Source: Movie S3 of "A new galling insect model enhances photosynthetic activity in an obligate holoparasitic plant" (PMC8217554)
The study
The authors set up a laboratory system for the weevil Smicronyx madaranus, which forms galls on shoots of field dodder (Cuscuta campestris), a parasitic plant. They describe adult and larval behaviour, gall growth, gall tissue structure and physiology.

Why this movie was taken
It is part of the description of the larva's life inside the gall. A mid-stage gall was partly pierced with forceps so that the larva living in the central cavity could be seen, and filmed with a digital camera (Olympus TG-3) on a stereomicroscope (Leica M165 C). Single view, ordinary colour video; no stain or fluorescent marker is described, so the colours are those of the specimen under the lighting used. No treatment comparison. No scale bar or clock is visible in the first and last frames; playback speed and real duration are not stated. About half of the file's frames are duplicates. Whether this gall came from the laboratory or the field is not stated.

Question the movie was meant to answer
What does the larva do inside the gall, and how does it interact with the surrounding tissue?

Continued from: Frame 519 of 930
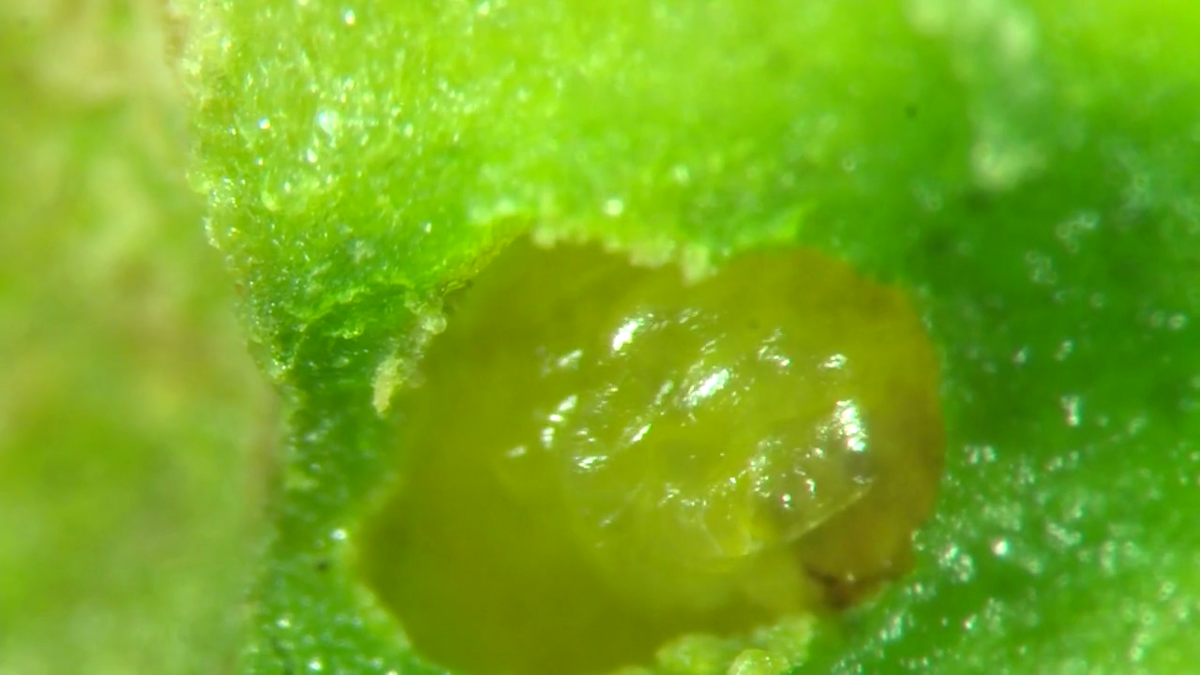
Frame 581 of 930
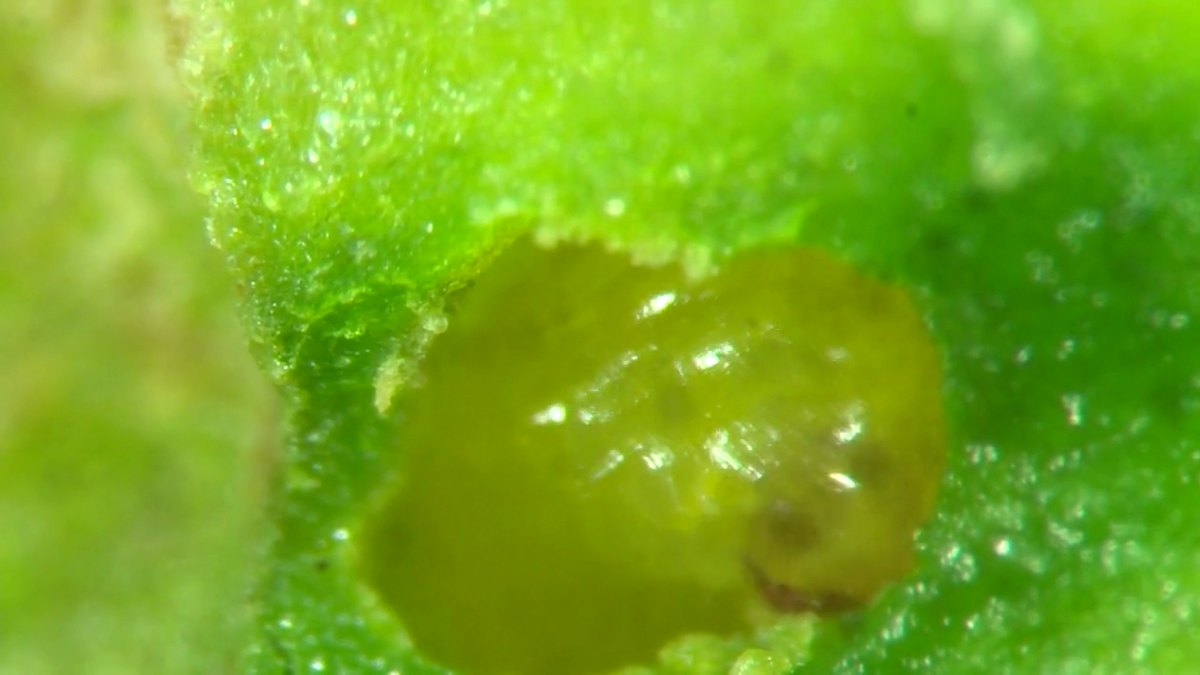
The larva finishes its bout under the thoracic hood, then pushes its head out and brings its jaws back beside the pale crumbs it left earlier, so it revisits work sites rather than grazing steadily along the wall. The mouthparts first dip almost out of sight and return. The face then rolls toward the trunk side, the dark edge broadens and narrows to a point again, and these strokes continue as the hood begins to draw back. Hooding is therefore not needed for the stroke, as my last note suggested.

The fastest change comes last: the clear fold slips off the capsule and the mouth spreads wide near the crumbs. Many small trunk creases give way to fewer, smoother folds, probably because haemolymph pressure stretches the front segments as neck muscles aim the head. The shadowy patches turn with the capsule, which fits internal jaw muscles, though pigment is possible.

The crumbs and rim show no clear loss, so swallowing remains unproven.

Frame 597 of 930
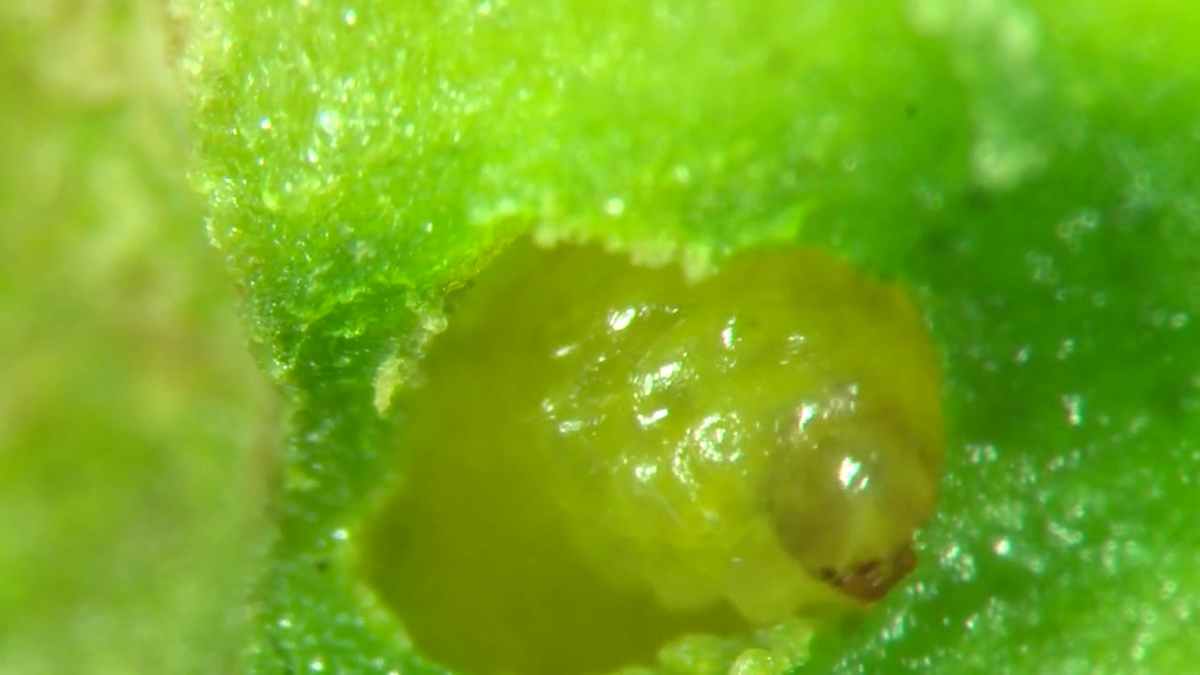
The larva ends its bout at the pale crumbs and carries its jaws back to the intact wall, the same work-then-shift pattern as before. The head first swings quickly toward the trunk side with the dark mouth edge held broad. It then rolls its face outward, the capsule clears into a smooth dome, and the mouth edge draws into a point. A slower drift finally sets that point against the rim.

Behind the head, thoracic folds round up into mounds, and pale, soft lobes bulge into the chamber on the side away from the wall. Haemolymph is probably swelling these segments while muscles on the wall side shorten and bend the head over. The lobes may be the fleshy pads that legless weevil larvae use for grip.

A pale midline shows on the capsule, probably a seam in the cuticle, with shadow to the side of it, which fits paired jaw muscles. The crumbs remain, and no tissue visibly enters the mouth.

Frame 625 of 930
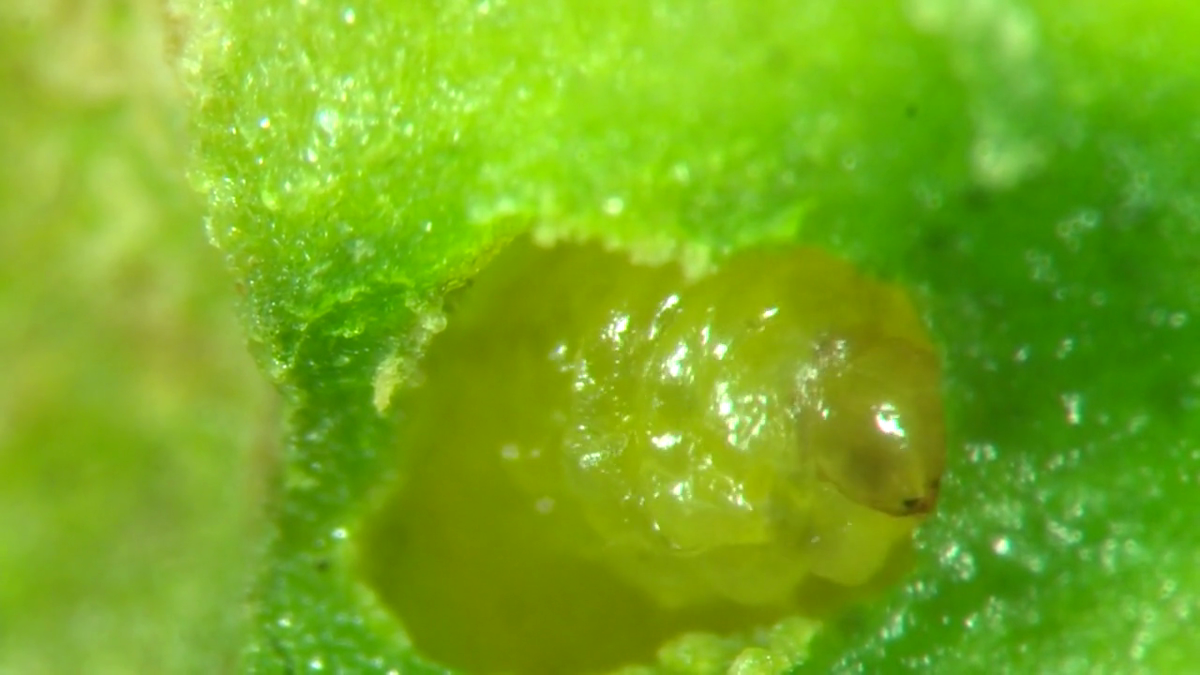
The larva shifts its jaws further along the intact wall, away from the crumbs, then turns its face into the new spot, another short bout followed by a move. It first makes small strokes in place, drawing the mouthparts into a blunt point. The head then swings quickly up along the rim, briefly showing the dark mouthparts broadly. More slowly, it rolls toward the wall until only a thin dark edge remains visible, probably pressing the jaws onto tissue.

The rounded mounds behind the head break into closer ridges as the front trunk moves with it, so body-wall muscles are probably shortening these segments while neck muscles aim the head. The soft lobes bulge below the head but lift clear of the crumbs, leaving a gap; this weakens my idea that they grip, at least here, and favours passive swelling by haemolymph.

A dark spot stays at the capsule margin beside the jaws as they change shape, which fits a mandible hinge or eyespot. The vacated wall shows no clear bite mark, so ingestion remains unproven.

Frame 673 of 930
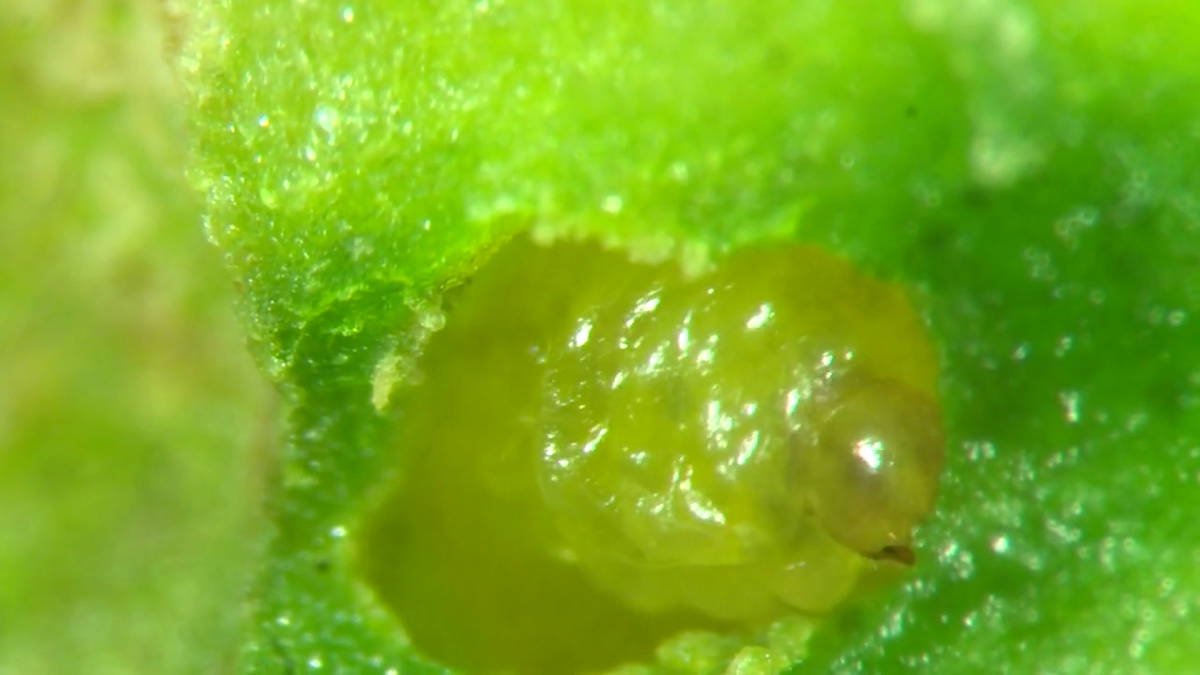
The larva works the new spot with small strokes, then slides its jaws back along the rim toward the crumbs, so it again shuttles between neighbouring sites. For most of the interval the head only rocks slightly, dipping, lifting and settling while the dark mouth tips stay at the wall. The head then swings down quickly, and the mouthparts finish as a dark, beak-like point projecting from the capsule beside the rim, short of the crumbs.

During the strokes, scattered creases on the trunk gather into a branching furrow that persists through the swing. Body-wall muscles are probably shortening on the side toward which the head bends. The soft lobe below the head travels with it and closes part of the gap to the crumbs, which fits a haemolymph-filled fold carried by the thorax better than a fixed foothold.

The shadow inside the capsule turns with it, as jaw muscle would. The vacated wall keeps its outline, so these strokes remove little visible tissue, and swallowing remains unproven.

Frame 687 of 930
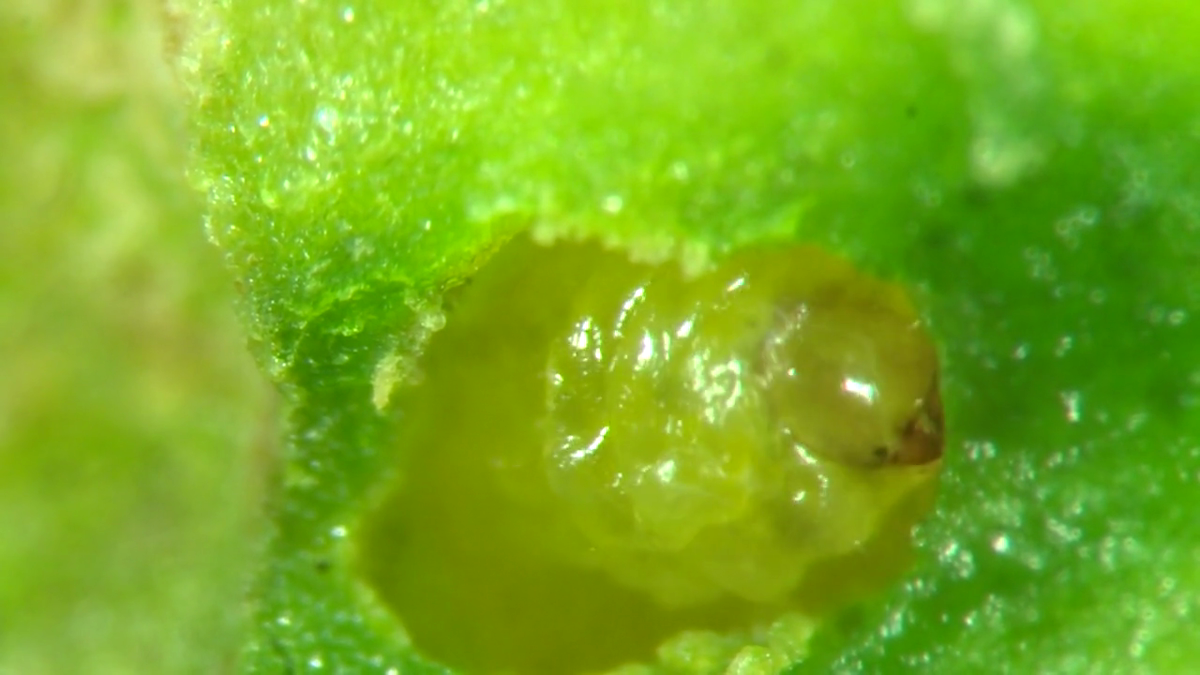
The larva gives up the spot near the crumbs almost as soon as it reaches it and swings its jaws back up the intact wall, so its work there was at most a few strokes. At first the head nearly holds still, with the dark beak opening only slightly beside the rim. The head then sweeps quickly away from the crumbs, slowing as it arrives, and the face rolls into view with the brown mouthparts broad against the wall.

The branching furrow on the trunk breaks up as the head swings, while creases on the side it turns toward line up as parallel ridges. This fits muscles shortening on that side as those on the other relax. A rounded thoracic lobe swells below the head and the soft folds lift off the lower rim, probably as haemolymph shifts to the stretched side.

The dark spot rides on the capsule margin at the base of the mouthparts, still compatible with a hinge or an eyespot. The crumbs and vacated rim look unchanged, so again no feeding is demonstrated.

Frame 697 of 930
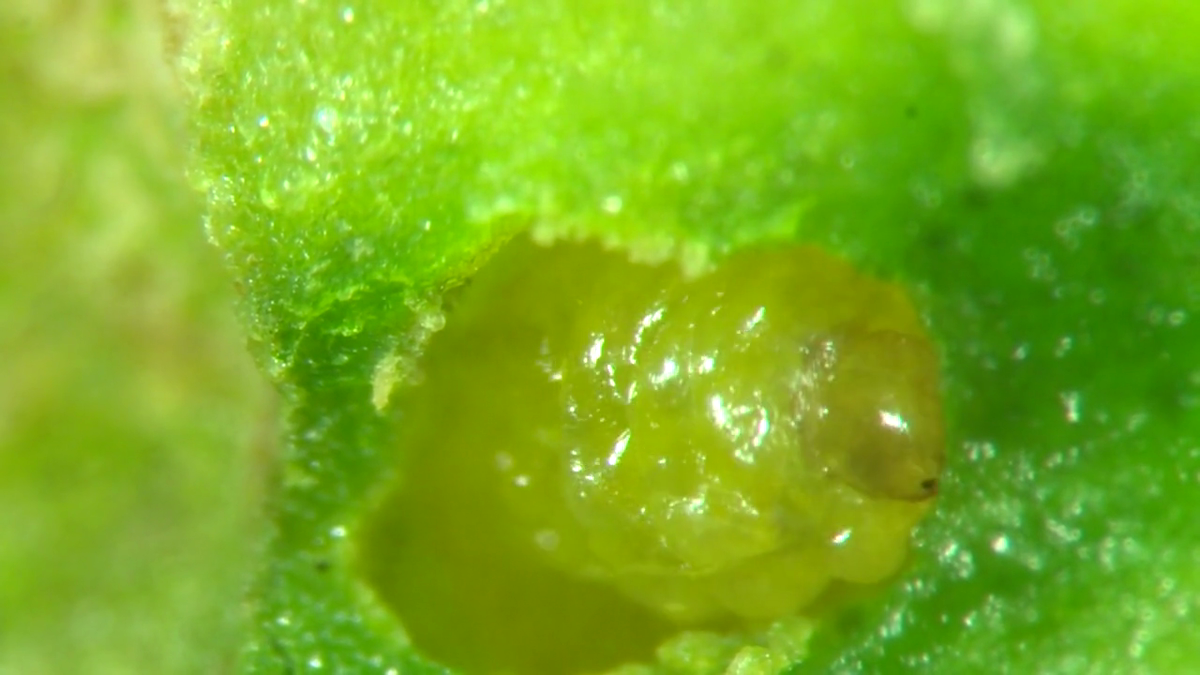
The larva turns its face into the wall it has just reached and drives its head deeper against it, starting another working bout rather than moving on again. The head tips quickly outward and slightly back toward the crumbs, and the broad brown mouthparts roll out of sight behind the rim. It then settles with only slow, slight further movement, which fits jaws being pressed onto tissue, although bites cannot be seen from this angle.

The front trunk follows the head toward the wall. A smooth, rounded lobe swells below the capsule, and the folds beneath it sag back toward the crumbs, closing most of the gap that opened during the last swing. Trunk muscles are probably pushing haemolymph forward, swelling these folds and backing the head's thrust.

The dark spot stays sharp on the capsule margin after the mouthparts disappear, so it belongs to the capsule rather than the moving jaw; eyespot and hinge both remain possible. Ingestion is still not visible.

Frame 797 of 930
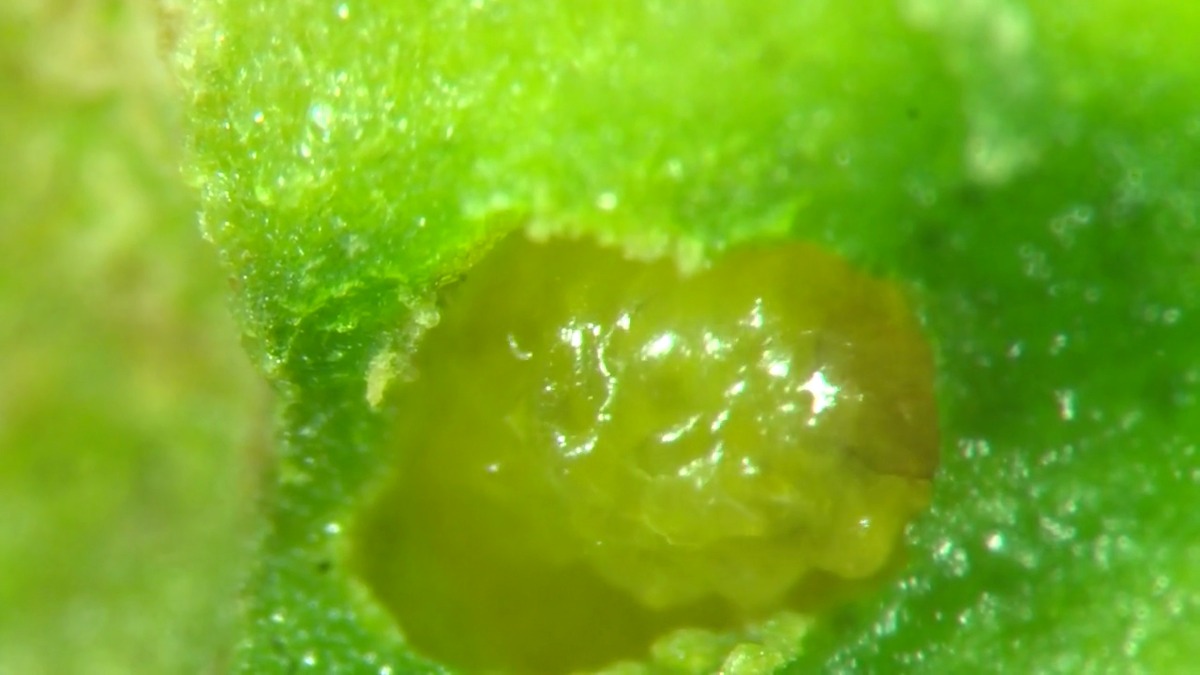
The larva lifts its head in two quick nods, then drives it deeper against the same wall, so this becomes its longest bout with the jaws mostly out of sight. The nods roll the capsule back into view as a clear dome, with its dark spot and, briefly, its brown jaws showing. It then tips outward under the rim and the spot disappears. After a stretch of slight rocking, the head eases out twice more, showing the spot again, and sinks back each time, which fits repeated strokes on tissue beneath the opening.

The thorax follows the head and covers much of the capsule. Creases line up into oblique ridges behind it, and the folds below become scalloped and lift from the crumbs. Body-wall muscles are probably shortening the front trunk while haemolymph pressure supports the thrust.

The rim keeps its outline, but the jaws now work behind it, so I leaned too heavily on intact rims as evidence of little tissue removal. Feeding on the hidden chamber wall is plausible, though sheltering from light would also fit.

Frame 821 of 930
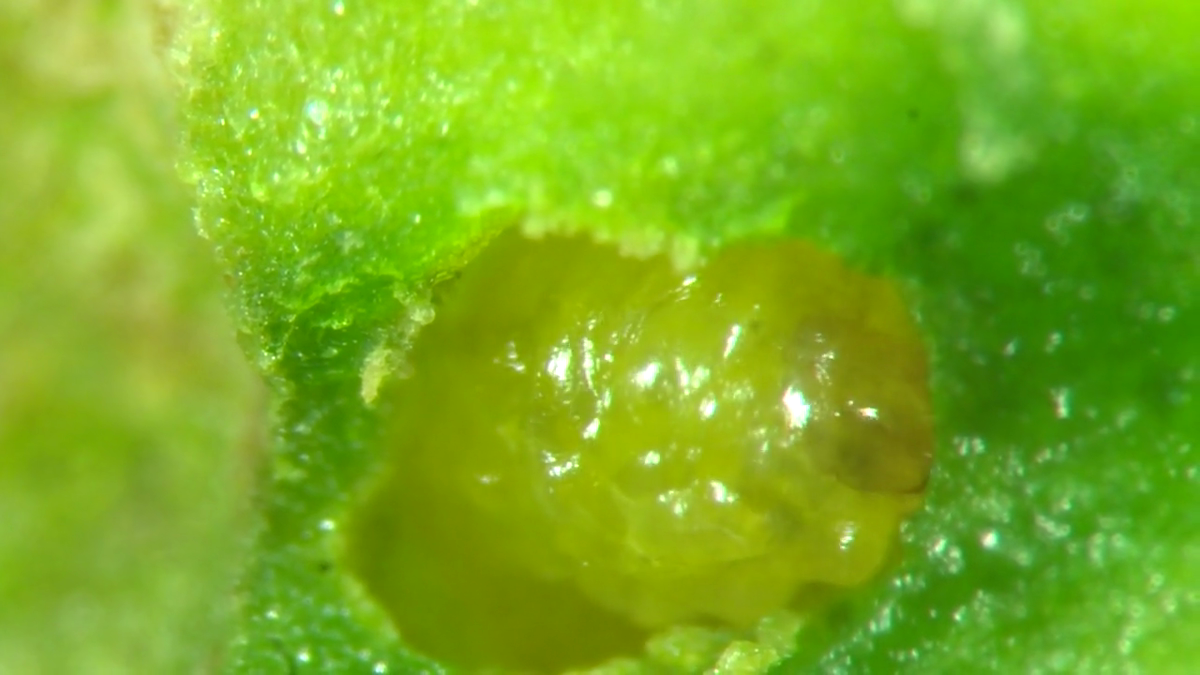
The larva keeps up its bout at the hidden wall, rolling its head out and back once and then starting to ease it out again. The head rolls outward quickly, so that the dark mouth tips appear briefly at the rim just above the soft lobe, then sinks more slowly until they are out of sight. It holds there nearly still before the lower edge of the capsule comes partly back into view. This return to the same place fits repeated biting or scraping better than simple sheltering from light, though jaw contact with tissue is still hidden.

The oblique ridges behind the head break into short, scattered creases after the outward roll, while the trunk shifts little. Front trunk muscles are probably relaxing and shortening again to rock the head, with the hind body as a brace. The shadow inside the capsule stays visible when the mouth tips vanish, so it is not the mandibles themselves; jaw muscle remains a good candidate. The crumbs look unchanged, and no swallowing is visible.

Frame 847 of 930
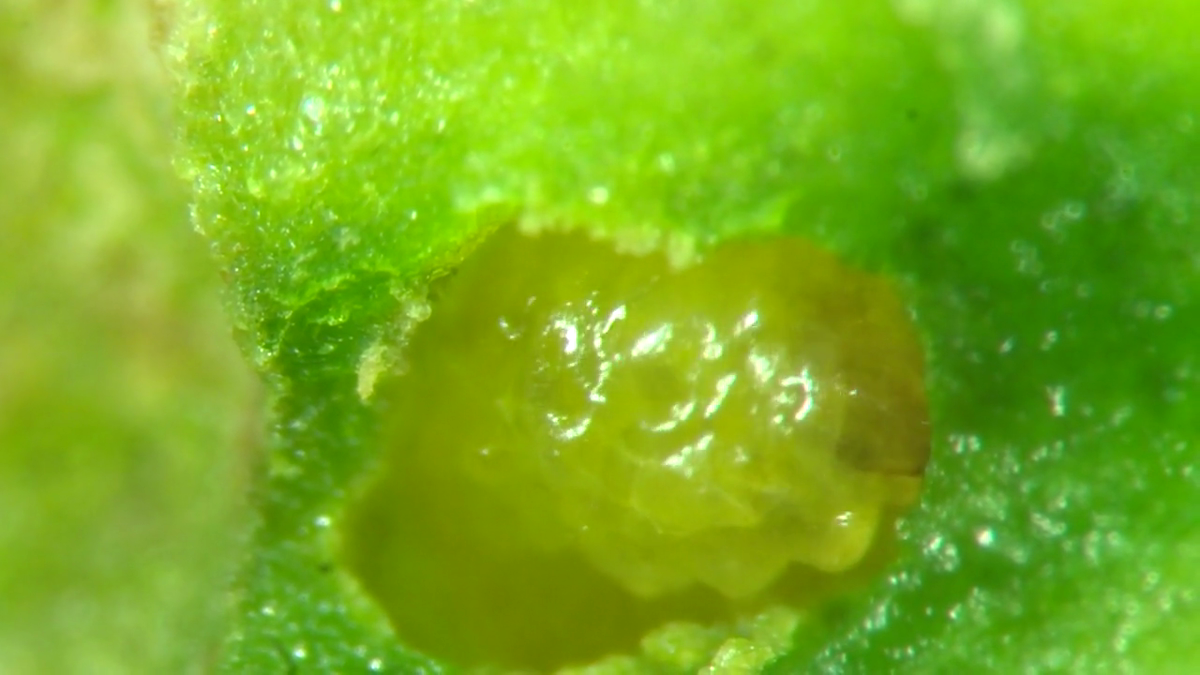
The larva stays at the hidden wall and gathers its front trunk up behind its head, so the outward easing at the end of my last note was only part of a small rocking stroke. The capsule sinks slightly, nearly pauses, and its lower margin then eases back out, while the mouth tips never reappear. The larger movement comes last and fastest: scattered trunk creases join into curved, oblique ridges, and a clear thoracic fold covers more of the capsule's back.

Body-wall muscles are probably shortening these segments, with the displaced haemolymph rounding out the folds and supporting the head against the tissue. The folds below become a scalloped row and lift off the crumbs, opening a gap. The body therefore does not need that contact as a brace here, and probably holds itself against parts of the chamber out of view.

This resembles the earlier hooded bouts and fits continued biting or scraping, but drawing in from the light remains possible, and neither tissue removal nor swallowing is visible.

